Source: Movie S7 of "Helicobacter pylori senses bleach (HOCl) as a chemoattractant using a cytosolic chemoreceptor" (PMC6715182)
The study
The authors test candidate chemical signals for TlpD, a cytosolic chemoreceptor of the stomach bacterium H. pylori, using purified signalling proteins and swimming bacteria. One candidate is hypochlorous acid (HOCl, bleach), an oxidant made by neutrophils during inflammation.

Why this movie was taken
It belongs to a set in which wild-type and mutant bacteria are filmed in buffer or HOCl and their swimming reversals (abrupt direction changes) are counted by automated tracking. Here, H. pylori strain G27 lacking TlpD is in 1 mM HOCl in PBS, pH 7; S6 Movie is the same mutant in buffer alone. Cells are mixed with the solution before filming, so there is no point source. Single panel, brightfield, 20× objective, 37°C, no fluorescent marker. The methods state 30 s videos at 25 frames per second; no clock is printed, and the playback speed of this file is unsure. Scale bar 100 µm (printed "100 uM"). The paper does not identify the large bright objects.

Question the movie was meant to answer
How do bacteria lacking TlpD swim in HOCl, and how often do they reverse?

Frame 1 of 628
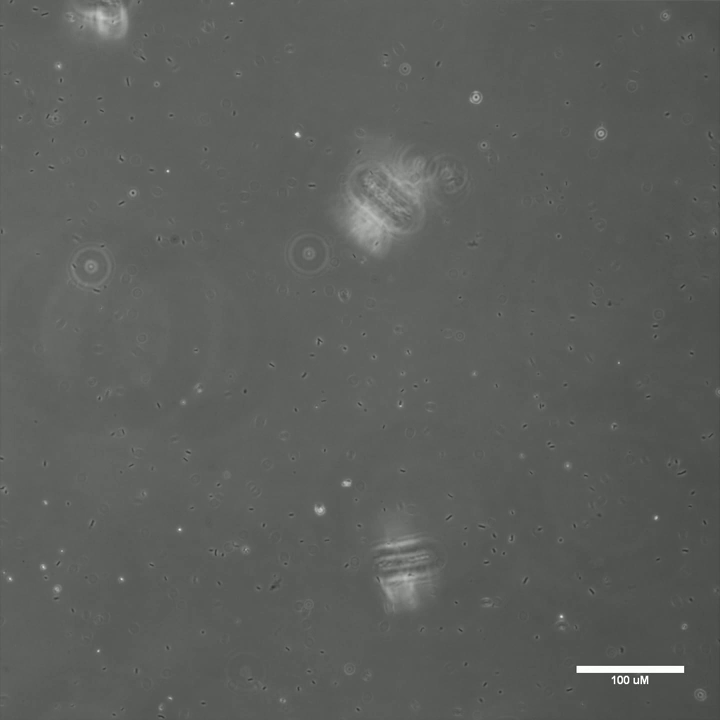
These are *Helicobacter pylori*, rods a few micrometres long that are known to swim with a bundle of sheathed flagella at one pole. In this species, chemoreceptors control the kinase CheA, which phosphorylates CheY. Other work indicates that CheY-P pushes the flagellar motors from their default rotation towards the opposite one, and that a switch sends the cell backwards, mostly along its old path (PMC7834020). There, reversals were rare when either rotation dominated and commonest in between, so reversal count is an indirect readout of kinase activity; an attractant lowered it. These cells lack the cytosolic receptor TlpD but should keep TlpA, TlpB and TlpC. HOCl is mixed in evenly, so the test is of reversal frequency, not of migration up or down a gradient. If TlpD carries the HOCl signal, this mutant should reverse about as often as it does in buffer (S6 Movie). HOCl could also damage motility directly, so continued swimming matters as a control.

At the start, the population is dispersed and the cells keep their rod form, with no widespread clumping or obvious lysis. The rods point in many directions, as expected without a gradient. Fainter, ringed outlines are probably cells above or below the focal plane, so swimmers may enter or leave view. A few rods lie end to end or close together, possibly dividing or merely neighbouring. One still frame cannot show which cells are swimming or reversing.

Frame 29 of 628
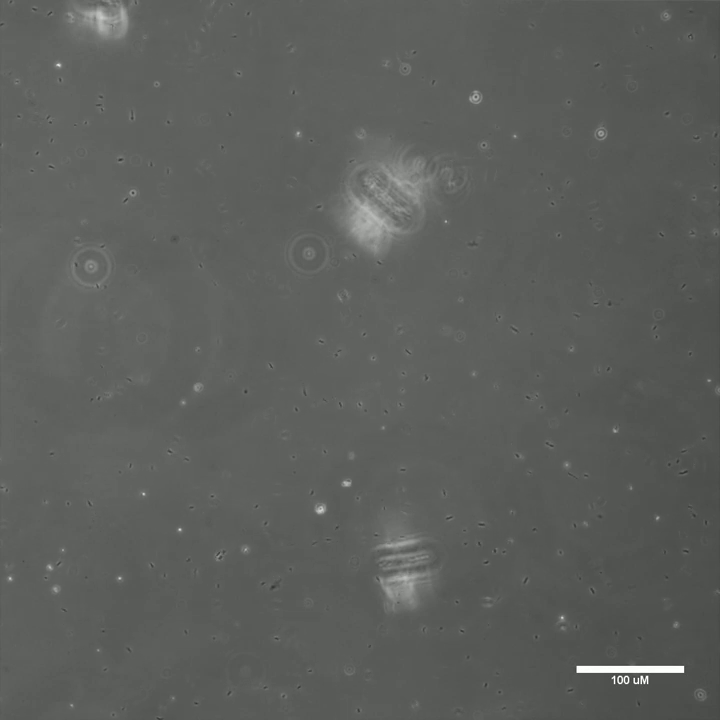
The ΔTlpD cells are swimming in 1 mM HOCl, so the oxidant has not broadly disabled their flagellar motors or the proton motive force that powers them. Rods that can be followed cover roughly 15–30 µm each second (if playback is 25 frames per second), too far for Brownian motion of a cell this size. They mostly run smoothly along gently curved paths, and neighbours head in different directions, which argues against a common flow carrying them. About half of the in-focus rods barely shift and may be stuck or poorly motile, so the field holds two kinds of cell from the start.

In one spot, a few separate rods draw into a tight group. That is far too fast for growth or division, so it is probably a chance meeting or brief adhesion, and there is no general clumping. No followed swimmer makes a clear turn-back here, but a second is too short to say anything about reversal frequency.

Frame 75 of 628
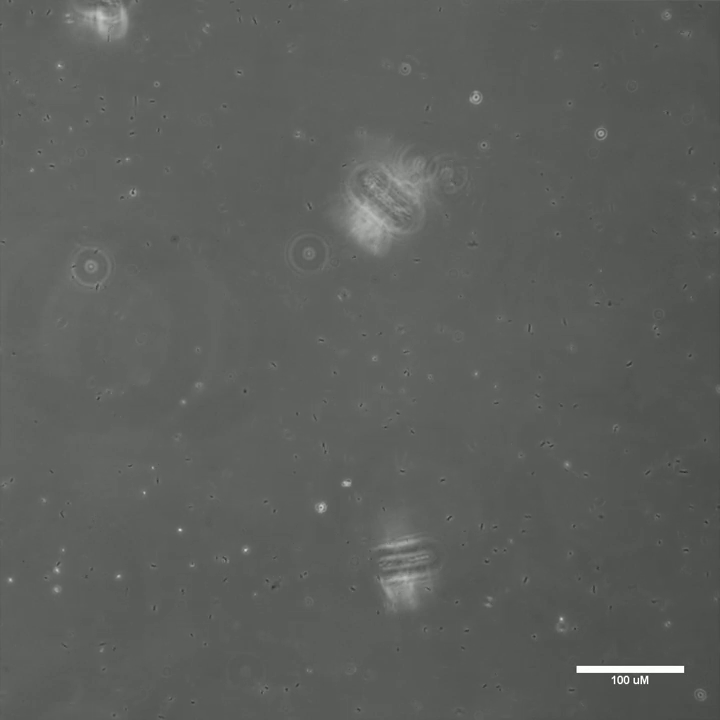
The ΔTlpD population keeps swimming over nearly two more seconds (at 25 frames per second), so its motors are still powered in 1 mM HOCl. Followed rods average a little over 20 µm/s, and several trace most of a circle roughly 15–25 µm across. Circling is known for bacteria swimming very close to a surface, where drag on the body and flagella turns the cell (PMC7834020), so these cells are probably skimming the glass. Their turning is smooth and is not a reversal. About half of the in-focus rods stay put, and no shared direction of travel emerges, as expected with HOCl mixed in evenly.

The tight group noted earlier shifts its outline and orientation while staying nearly in place, then looks looser by the end, with rods lying apart. Attached cells' flagella probably turn and pull at the group, although it also blurs as it tilts through focus. A darker clump nearby hardly changes, so those cells are probably stuck together or to the glass. Rods still show no spreading clumping or obvious lysis.

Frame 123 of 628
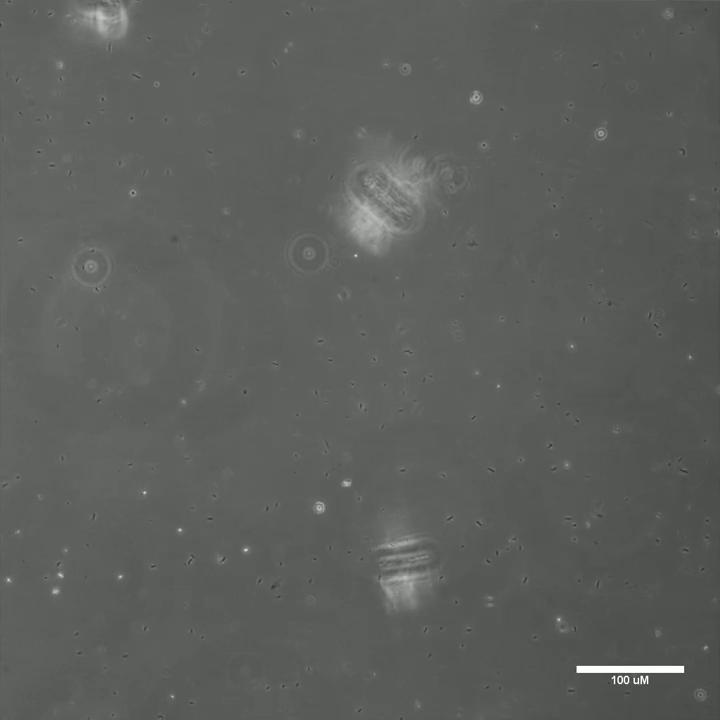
The ΔTlpD cells keep swimming in HOCl for about two more seconds (at 25 frames per second), still at a little over 20 µm/s, and some again run in smooth loops. The half that stays put and several compact bright bodies only jitter in place. That contrast within one field points to flagellar propulsion, not flow, and motility shows no obvious decline.

The small group corrects my earlier reading of a brief encounter. It shows by turns a compact bright body and a dark rod or V of rods at nearly the same spot, and the exchange now looks regular, about two and a half times a second since the start. Brownian tipping would be irregular, so one or more held cells are probably being spun by their own flagella, with the rod pointing towards us once per turn. Such spinning shows that motors turn even in cells that do not travel. The darker clump still holds its place, with one or more rods close beside it late in the interval, perhaps only passing.

No clear reversal stands out among the followed swimmers.

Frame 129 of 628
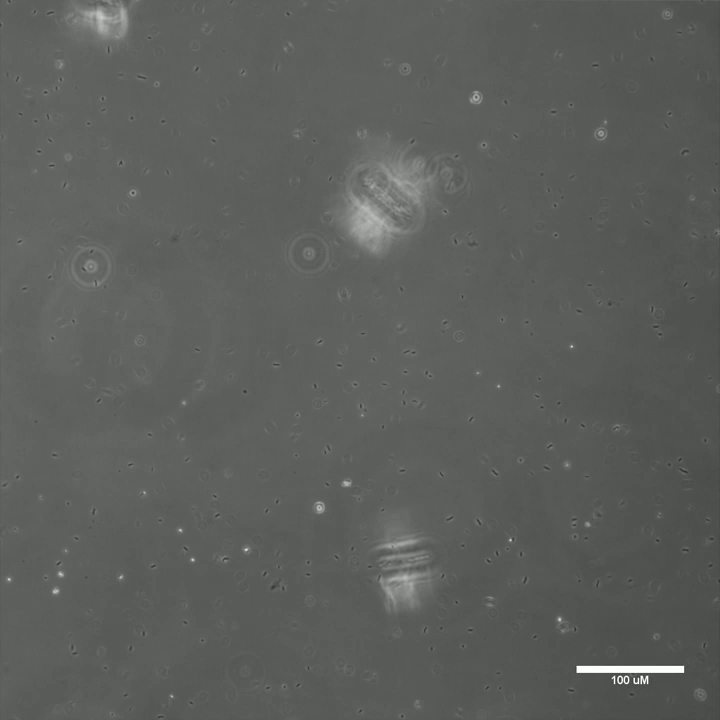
The ΔTlpD cells are still swimming in HOCl. Even in this short interval (about a quarter of a second at 25 frames per second), a few free rods cover several micrometres while many others barely shift. Two of the clearest movers take smooth, diverging paths without turning back, too brief a view to say anything about reversal frequency.

The attached group closes from its V into a compact bright body, then shows as dark rods again, still at the same spot. Beside it, a dark rod gives way to a bright point. Such quick exchanges suggest that rods tip end-on and act like small lenses, so some of the compact bright bodies noted earlier may be upright cells. Flagellar torque on tethered cells could drive this, though Brownian tilting may contribute.

Faint rings appear abruptly across the whole field, probably because the video's image detail was refreshed; they are not newly arriving bacteria.

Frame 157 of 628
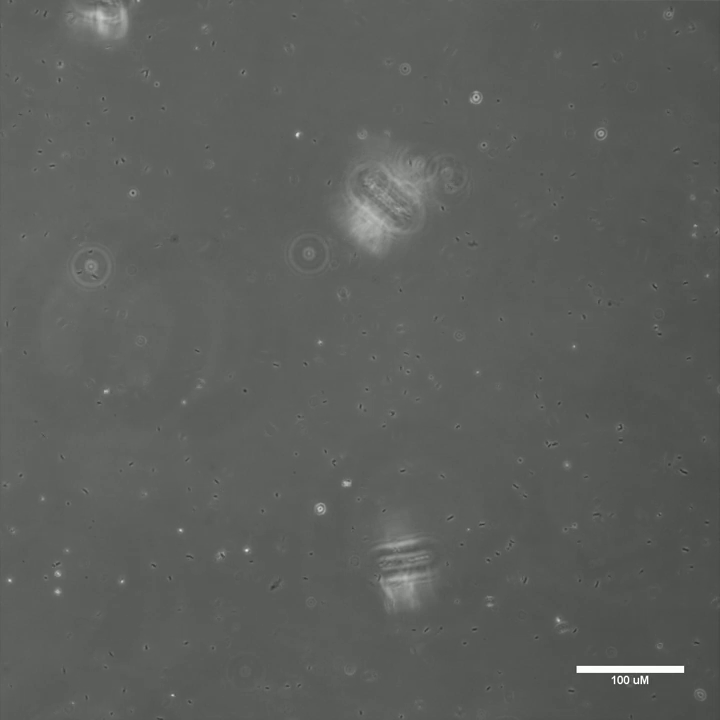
The ΔTlpD cells keep swimming in HOCl for roughly another second (at 25 frames per second): free rods again run smoothly in differing directions at a little over 20 µm/s while non-travelling cells hold their spots, so flagellar power shows no obvious decline.

Beside the spinning group, the bright point noted last time becomes a dark rod again, then stays in that form at almost the same place. This strengthens the idea that some bright bodies are rods tipped end-on, here with a cell probably held by one end, although a small focus change could contribute. The group itself keeps exchanging dark rods for a compact bright body several times within this second without leaving its site, as expected of a held cell turned steadily by its motors rather than one merely jostled by Brownian motion.

Rods that lay close to the darker clump are gone by the end while the clump stays, which fits passing swimmers rather than recruitment. The swimmers I can follow make no clear turn-back in this short view.

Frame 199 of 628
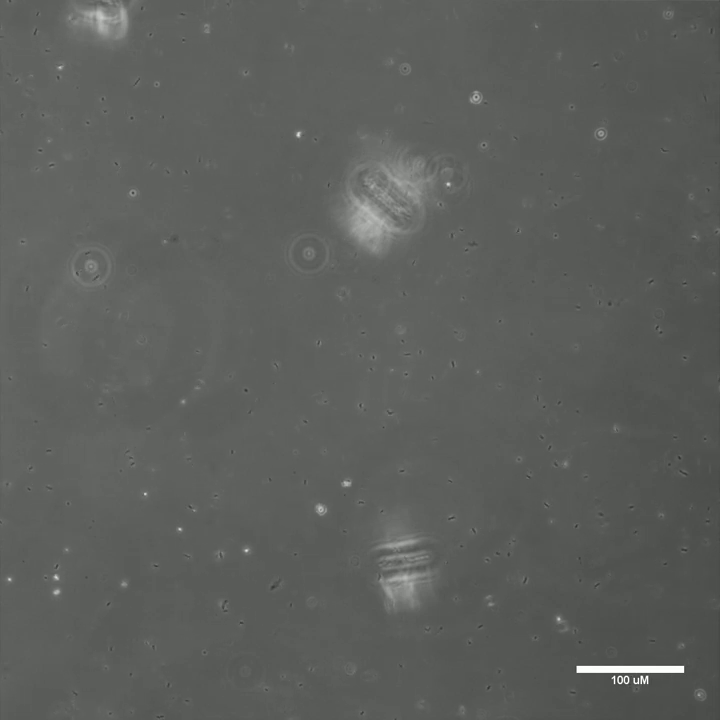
The ΔTlpD cells keep swimming in HOCl for nearly two more seconds (at 25 frames per second). Free rods again scatter in differing directions at about 24 µm/s, and four of them complete most or all of a circle, from about 8 to 20 µm across, without turning back. Cells that keep circling have steadily driven flagella and are probably close to the glass. The other half of the rods hold their sites.

The spinning group cycles several times within this interval between a compact bright body and dark rods, without leaving its spot. The repetition favours turning about a lasting anchor under flagellar torque. The dark rod beside it stays in place, as does the darker clump.

Elsewhere, a faint ringed body brightens into a point at one site, while another bright body gives way to faint outlines. This suggests cells tilting or changing depth, so brightness alone does not report health. A few free rods also converge into two loose groups by the end, more likely through swimming encounters than HOCl-driven aggregation. Reversal frequency remains unresolved, but smooth running is what I see in the cells I can follow.

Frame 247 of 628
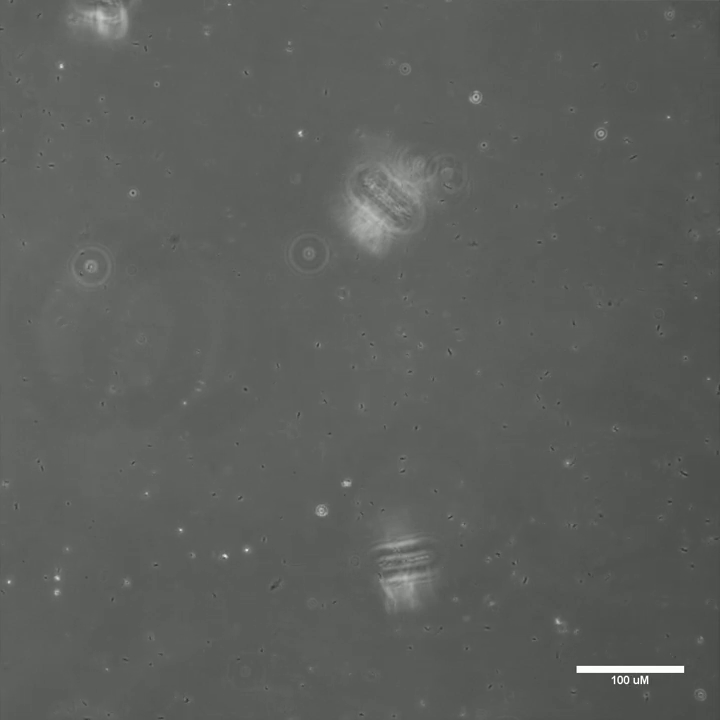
The ΔTlpD cells keep swimming in HOCl for nearly two more seconds (at 25 frames per second), at a little over 20 µm/s and with no sign that their motors are losing power. Circling is prominent here: seven of the followed cells complete most or all of a loop, five of them turning in the same sense. In other work, near-surface circles run in opposite senses for the two directions of flagellar rotation (PMC7834020), so these cells are perhaps mostly in one swimming mode, though cells at the opposite glass would also circle the other way.

Close gatherings of rods prove short-lived: two loose clusters present at the start are no longer at their sites by the end, and rods overlapping a ringed body have also left. This supports chance encounters between swimmers over HOCl-driven aggregation. The darker clump, a few steady bright bodies and about half of the rods hold their places.

Elsewhere, bright points come and go within a third to two-thirds of a second, consistent with swimmers tipping end-on or crossing focal depth. The spinning group stays at its site next to a steady bright body throughout, with its rod turning through successive angles and flashing bright, most recently at the end.

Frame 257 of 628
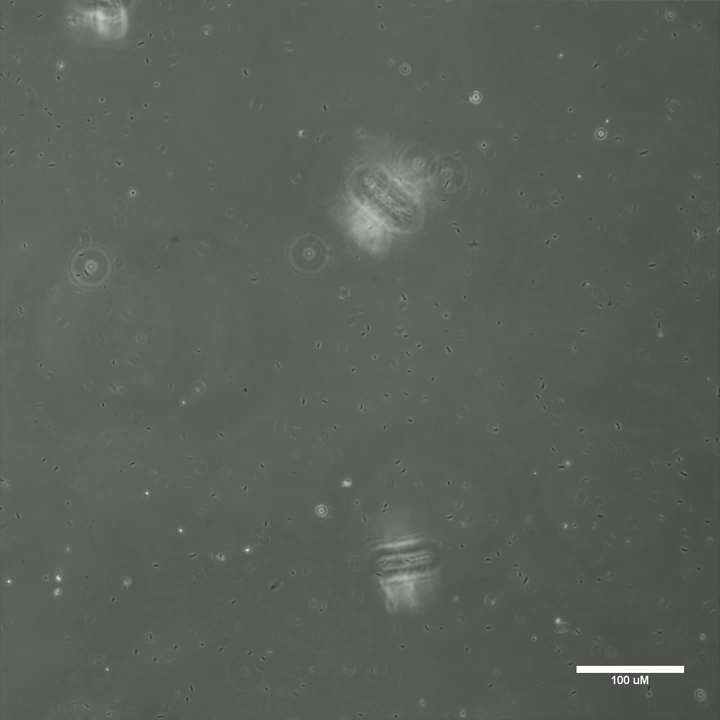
The ΔTlpD cells are still swimming in HOCl over this short interval (about 0.4 s at 25 frames per second), with no sign of motor failure. One rod beside the lower large bright object appears to swim about 15 µm along a gently bending path without turning back, a smooth run far too brief to estimate its reversal rate. A bent rod or pair farther away pivots while barely leaving its spot, probably a tethered cell or two joined cells turned by flagella or Brownian motion.

The spinning group dims from its compact bright form into a dark rod and blur, brightens again and ends as faint rods beside its steady neighbour. One full exchange in about 0.4 s keeps the pace of the earlier turns, so its motor has not slowed.

Faint rings return across the field, as at frame 129, again probably a video-detail refresh; between refreshes, out-of-focus cells may be undercounted.

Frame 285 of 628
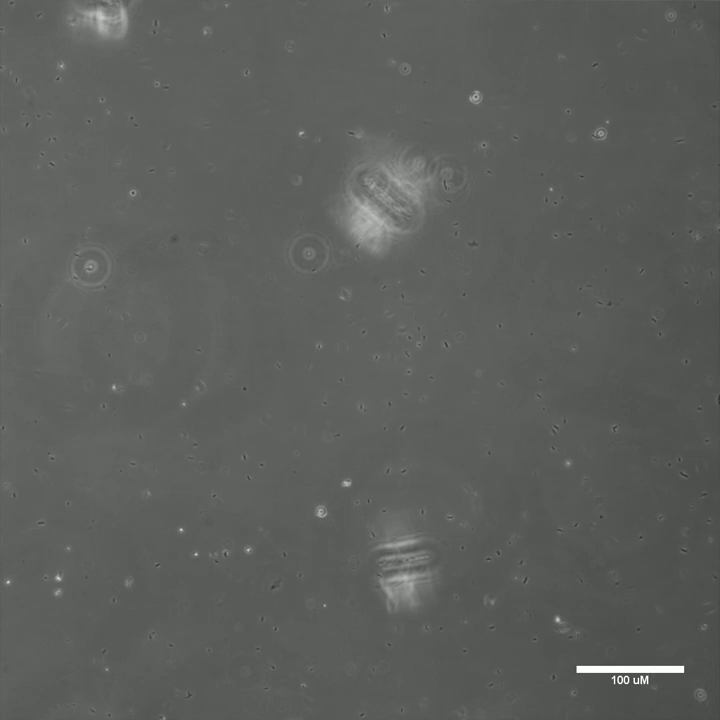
The ΔTlpD cells keep swimming in HOCl for about another second (at 25 frames per second): free rods again run in differing directions at about 20 µm/s, while close to half of the in-focus rods hold their sites.

The cell beside the spinning group, dark in the recent views, now turns from lying flat to a steeper angle, then becomes a bright point at the same place and stays so to the end. Seeing the rod swing before it brightens strengthens the reading of a cell held by one end and tipping upright, probably turned by its flagella or by Brownian motion. The group passes from blur to dark rods, a compact bright body, rods, paired bright spots and rods again, keeping its regular turning, and its clearest member is now a noticeably curved rod.

Elsewhere a long-steady bright point fades to a faint ringed outline, while a faint body brightens in place, again suggesting changes in tilt or depth rather than death. The apparent thinning of faint out-of-focus cells probably reflects lost video detail. No clear turn-back shows among the free cells I can follow.

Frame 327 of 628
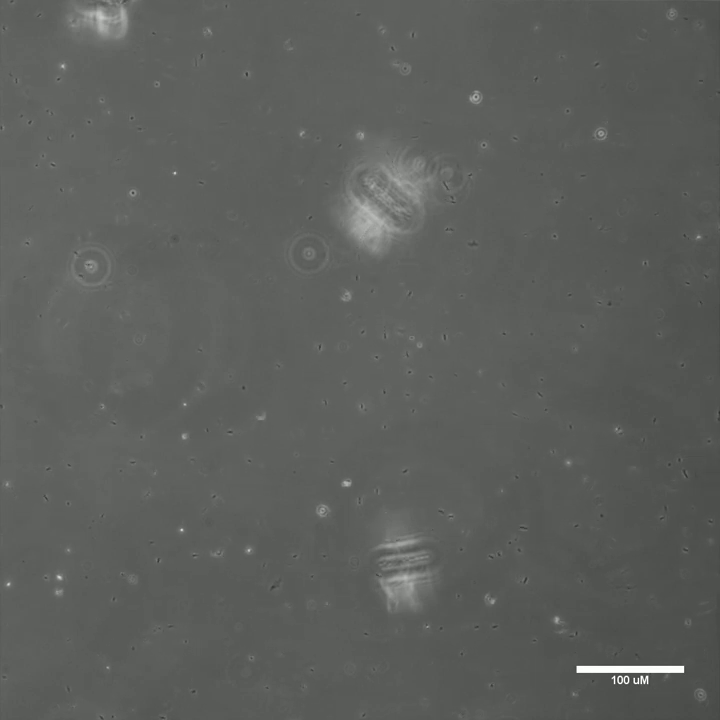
The ΔTlpD population still contains active swimmers after nearly two more seconds in HOCl (at 25 frames per second). Between the large objects, some rods leave their places and others appear, with no common heading, and a few again circle. Many in-focus rods, perhaps about half in this area, keep their positions throughout, some only changing angle. They may be stuck to the glass or poorly motile, and from this movie alone I cannot blame HOCl. They also matter for scoring, because cells that do not travel say little about reversals.

Near the persistent darker clump, the upright cell seen as a bright point at the end of a short row tips down within about half a second and then lies as a dark rod at the same place. A small rod swims past it just before, and may have nudged it, though its own flagella could have done so. It has neither left nor lysed. The curved rod in the spinning group keeps turning alongside. A faint ringed body below the upper large object gains contrast in place, probably through a change in tilt or depth. I can assign no reversal confidently.

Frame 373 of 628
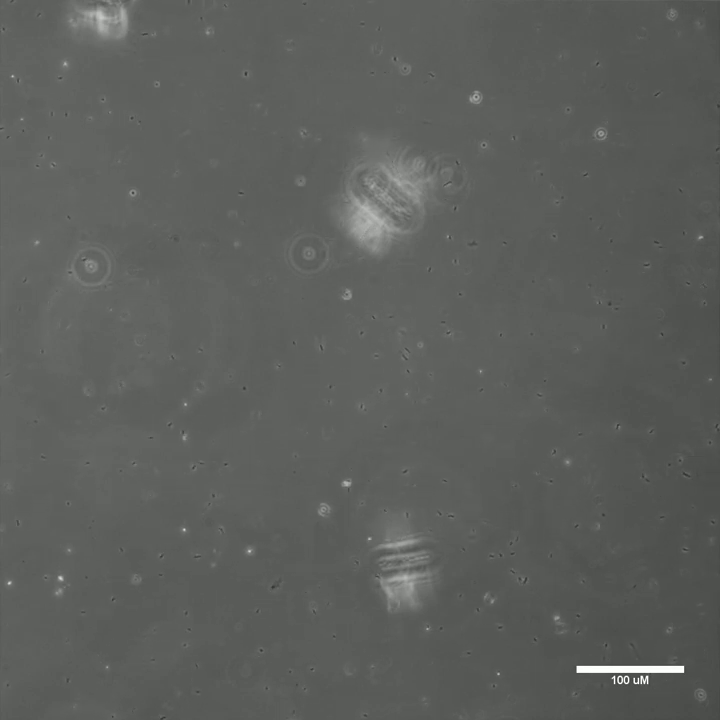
A held ΔTlpD cell now lets go and travels. The curved rod that has been spinning in the small group drifts off its site a little past midway and moves about 25 µm away by the end, at roughly 25 µm/s (at 25 frames per second), still rotating and changing between dark rod and bright form; two faint bodies stay behind. Its anchor was therefore temporary, and its motors were working all along. Holding and swimming are not fixed cell types here.

Around the darker clump, rods are replaced by others in differing positions while the clump stays put, and a few swimmers elsewhere complete most of a circle without turning back.

To the left of that clump's area, one rod appears to tip at its own site: it is dark for about the first second, shows as a bright point for roughly a third of a second, then is dark again. That round trip argues against lasting damage and fits a cell held by one end, turned by its flagella or Brownian motion, although a substitute rod is possible. Such turning at fixed sites is not a swimming reversal and should be excluded from scoring. I can assign no reversal to a free cell.

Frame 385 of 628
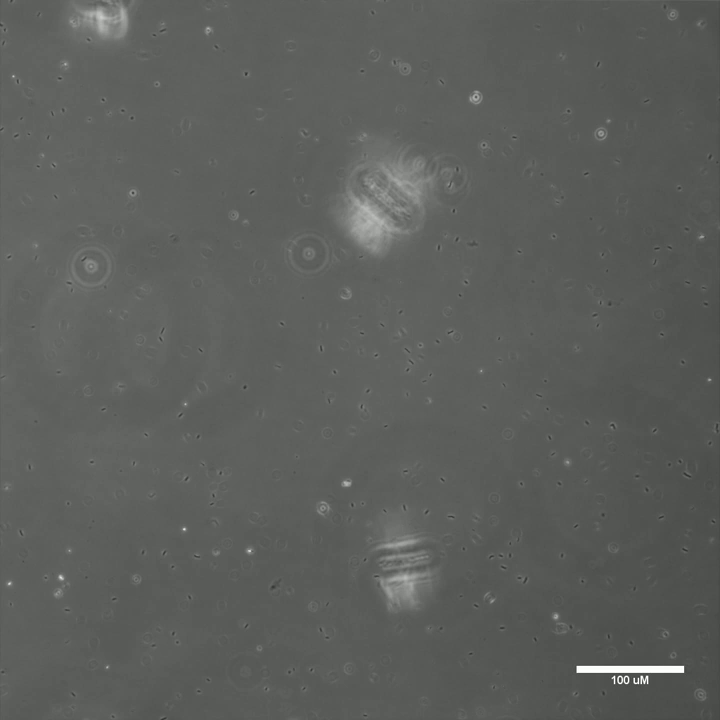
The ΔTlpD cells keep their flagellar drive in HOCl over this half second (at 25 frames per second). One free rod, left of the gap between the large objects, advances steadily toward a fixed bright point. It covers roughly 10–15 µm without turning back, or about 25 µm/s, if I have followed the same cell. That is within the range known for *H. pylori* swimming and far beyond Brownian drift. A run this short says nothing firm about reversal rate, but it suggests that at least this cell's motors are well powered.

Farther up, two rods draw together until they lie almost end to end, too fast for growth or division, so this is probably another swimming encounter. A mixed bright-and-dark body near the first rod dims to a faint outline and is gone within about a third of a second, probably a cell tipping or leaving focus.

More rods and faint rings appear abruptly at the end, 128 frames after the last such refresh, as before; the regular spacing confirms lost video detail rather than arriving bacteria.

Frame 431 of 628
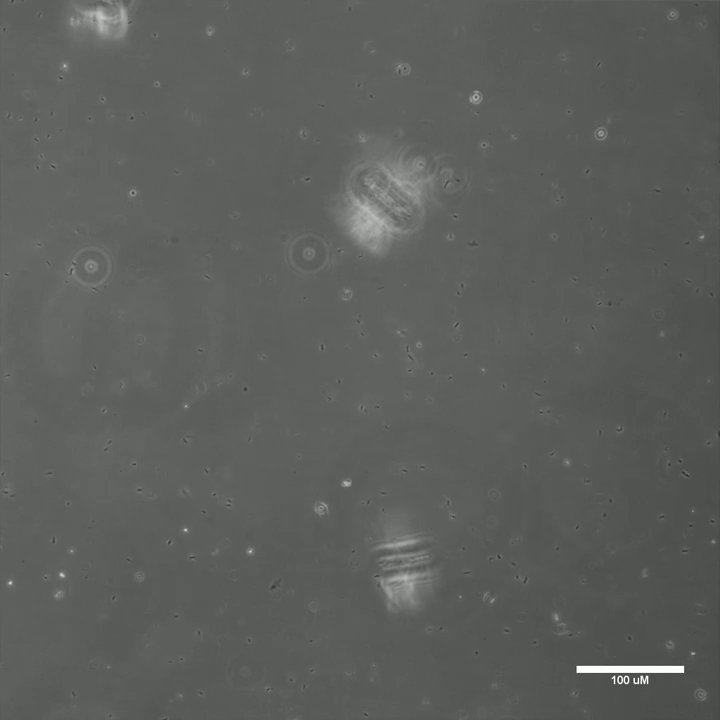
The ΔTlpD cells keep powered flagella in HOCl over nearly two more seconds (at 25 frames per second), and one swimmer gives a longer run. The rod heading for the fixed bright point passes within a few micrometres of it and continues beyond for over a second, covering roughly 35 µm at about 25–30 µm/s without turning back. It neither sticks to the bright body nor slows noticeably. Elsewhere about eight cells complete most or more than a full circle, mostly 15–25 µm across and nearly all in the same sense, so sustained smooth swimming near the glass is common. Smoothness alone cannot show whether HOCl lowers CheY-P, because cells lacking TlpD may run this way in buffer too.

The two rods that had come nearly end to end, probably the pair left of the gap, are gone from that site within about a third of a second, supporting a swimming encounter. Elsewhere, a lone rod below the upper large object and another closely aligned pair keep their places throughout while nearby rods leave. Held cells and active swimmers therefore still share the same HOCl, and no shared flow explains both.

